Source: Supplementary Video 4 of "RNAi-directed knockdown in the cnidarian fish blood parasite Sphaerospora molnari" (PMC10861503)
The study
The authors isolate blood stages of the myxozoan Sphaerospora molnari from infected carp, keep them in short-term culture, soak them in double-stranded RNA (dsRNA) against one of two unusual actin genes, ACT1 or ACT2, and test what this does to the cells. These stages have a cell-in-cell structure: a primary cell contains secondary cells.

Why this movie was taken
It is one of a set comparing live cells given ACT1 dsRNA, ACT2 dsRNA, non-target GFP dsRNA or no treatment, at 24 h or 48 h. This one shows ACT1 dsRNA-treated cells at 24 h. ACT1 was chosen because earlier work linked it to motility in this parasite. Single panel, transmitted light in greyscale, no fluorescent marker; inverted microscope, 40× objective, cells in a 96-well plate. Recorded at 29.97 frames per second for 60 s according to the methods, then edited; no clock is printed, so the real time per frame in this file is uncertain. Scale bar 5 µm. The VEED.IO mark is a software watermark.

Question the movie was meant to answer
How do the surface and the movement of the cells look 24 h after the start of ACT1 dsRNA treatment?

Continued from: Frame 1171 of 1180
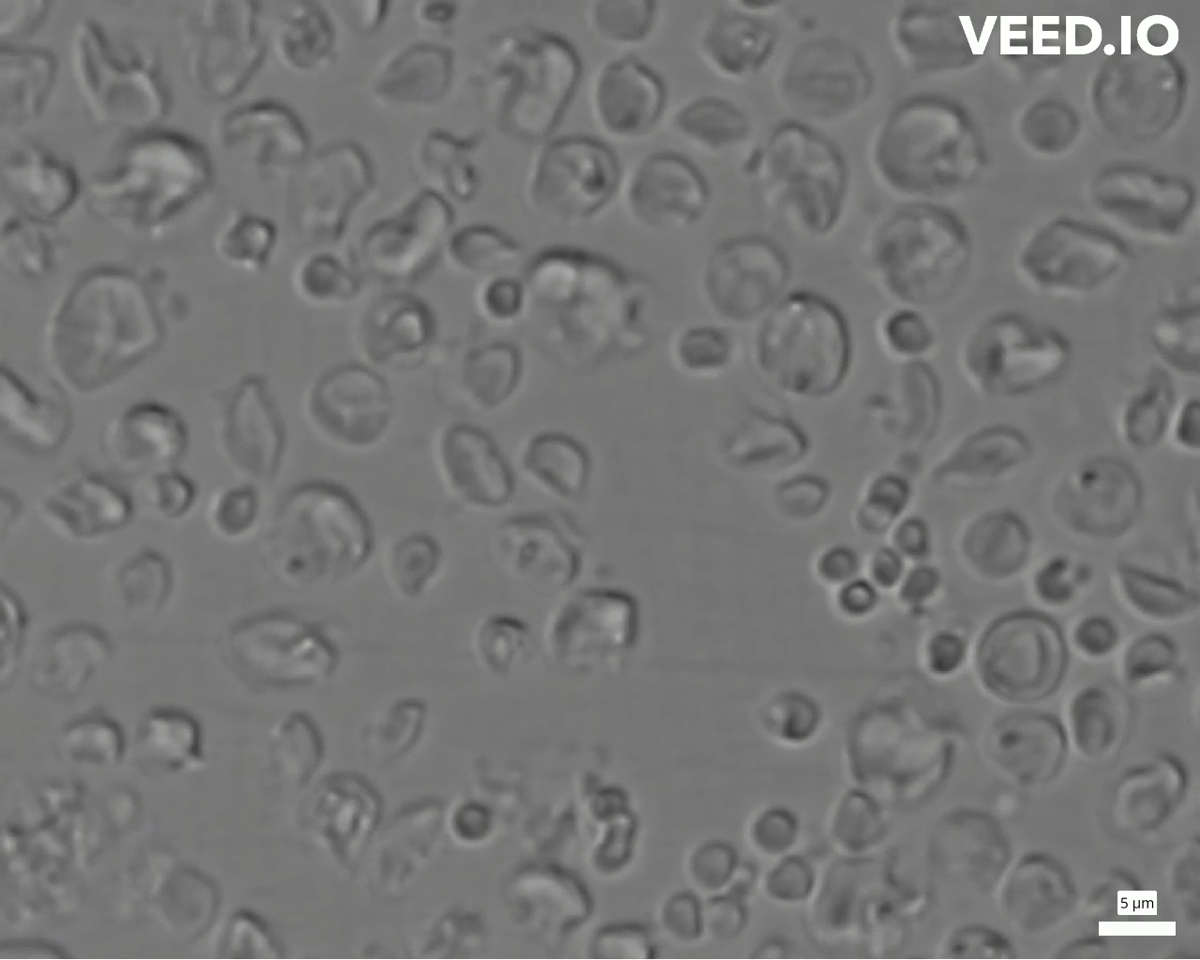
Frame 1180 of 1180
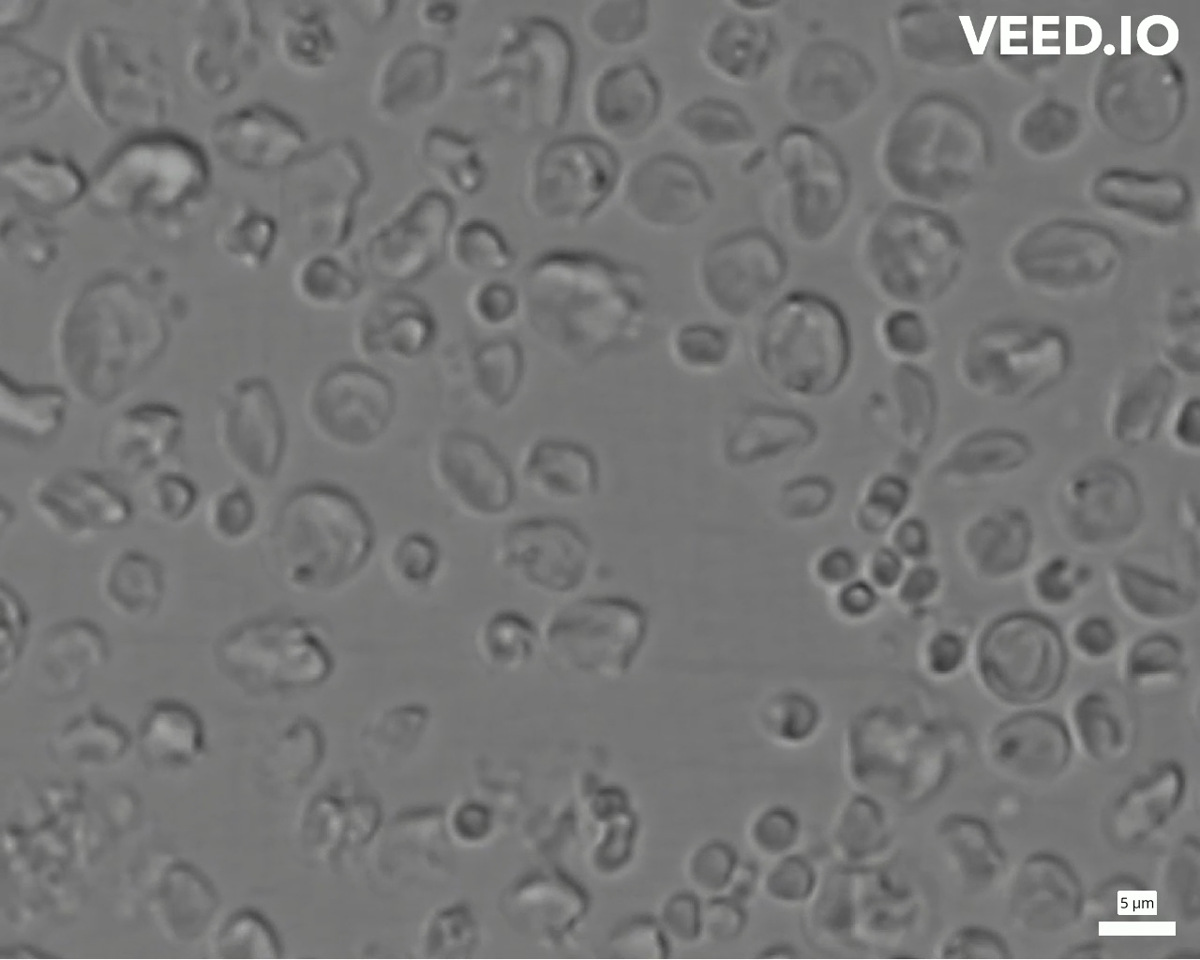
The blood stages are still remodelling as the movie ends, and even these last few frames hold clear changes. The deeply notched cell at the edge of the upper group fills its cleft to become a broad oval, probably as a fold opens when cortical contraction relaxes. The large fringed cell below it keeps its convex edge while its ragged side draws in, leaving a smoother arch. Its capped neighbour closes into a lens, and a tapering cell nearby ends with a flared, forked tip. Elsewhere a block-shaped cell narrows into a slightly waisted rod, by constriction or by turning. At the capture rate these changes take about 0.3 s, in line with folds that retract within 0.5–1 s and depend on both actin and myosin (PMC5159882). Myosin-driven contraction, its release and rapid actin turnover could each contribute, and the movie cannot separate them.

In the smaller cell-in-cell stage, the inner ring becomes notched, still ambiguous; the larger stage and compact cluster hardly change. At 24 h of ACT1 dsRNA, cells retain reversible folding and protrusion with little travel, as untreated and GFP-dsRNA cells of the same study also do at 24 h. Residual ACT1 or other actins could sustain this, and a partial defect remains possible.

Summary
Blood stages of *S. molnari* repeatedly fold, protrude, turn and recover. This is the membrane-fold-induced tumbling known for the parasite, in which actin- and myosin-dependent folds of the primary cell rotate it on the spot (PMC5159882). The movie itself shows shape and turning, not actin. Real time is uncertain: 1180 frames would last about 39 s at 29.97 frames per second, against about 60 s for the two 24 h controls, so the file was probably trimmed.

By frame 85, many cells were reshaping while the lysed clump and compact cluster stayed still, arguing against flow as the cause. Neighbours changed independently (frames 277–334), and fringes and spikes came and went (208–406). One large cell extended a tail by frame 491 and had absorbed it by about 605. Other cells bent into a thin V or pinched at the waist and reopened without dividing (589–790). A granule in one large rounded cell went once round its margin between about 569 and 725, roughly 5 s at the capture rate, which suggests whole-cell rotation. Spikes lined up along one edge by 841, and a kidney-shaped fold held for about 36 frames before reopening soon after 1114. Frame-to-frame change was steady from start to end, and net travel remained slight.

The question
The movie answers this well when set beside the 24 h controls. At 24 h of ACT1 dsRNA, many cells have irregular surfaces with folds, fringes, spikes or lobes, others are smooth, and individual cells switch between these states. Movement is vigorous reshaping and turning, nearly in place. Frames 334, 640, 922 and 1180 show the range of shapes; 541 to 736 shows protrusion, bending, recovery and rotation. Untreated and GFP-dsRNA cells also fold and protrude in place, with inert compact clusters beside them. Over 8 frames, image similarity in active areas falls to 0.55 here, 0.50 in untreated and 0.71 in GFP-dsRNA cells, so there is no sign of slowing. The authors likewise describe this movie as normal tumbling and report loss of axial motility, with folding continuing, only in ACT1 dsRNA cells at 48 h. My measure is blunt: the 48 h ACT1 movie gives 0.63, inside the same range, and cell density and contrast differ between movies. A subtle defect cannot be excluded, and knockdown efficiency is not shown. Residual ACT1 or other actins could sustain the activity.

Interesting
1. Some large cells rebuild fringes on the same side after withdrawing them (frames 922–1171). This could mean a lasting cortical polarity. Confidence is low, because other cells moved their active side, rolling can mimic either pattern, and earlier work found no leading edge (PMC5159882). Fast 3D imaging with a surface landmark and a live actin probe could test it.

2. In the larger cell-in-cell stage, the inner body alternates between bar, crescent and ring while the outer outline barely changes (334, 487, 988–1042). The secondary cell may turn or deform inside, or the whole round cell may tumble; features appearing at its rim near 465 and 1025 make tumbling plausible. I am confident of the changes, not of their cause, and the smaller stage could instead have a surface fold. Separate membrane labels for primary and secondary cells, imaged in 3D, would distinguish these.

3. The compact cluster stays inert, whereas other small cells, about 3–4 µm across, bend and extend tails (139, 736). Two-celled blood stages are 2.4–4 µm (PMC8833907), and stages of all sizes are reported to move alike (PMC5159882), so the active ones are probably small parasites and the inert ones released secondary, dying or host cells. Similar inert clusters in the controls argue against a knockdown effect. The difference is clear; the identities are guesses. Viability dye with parasite- and host-specific labels could resolve them.

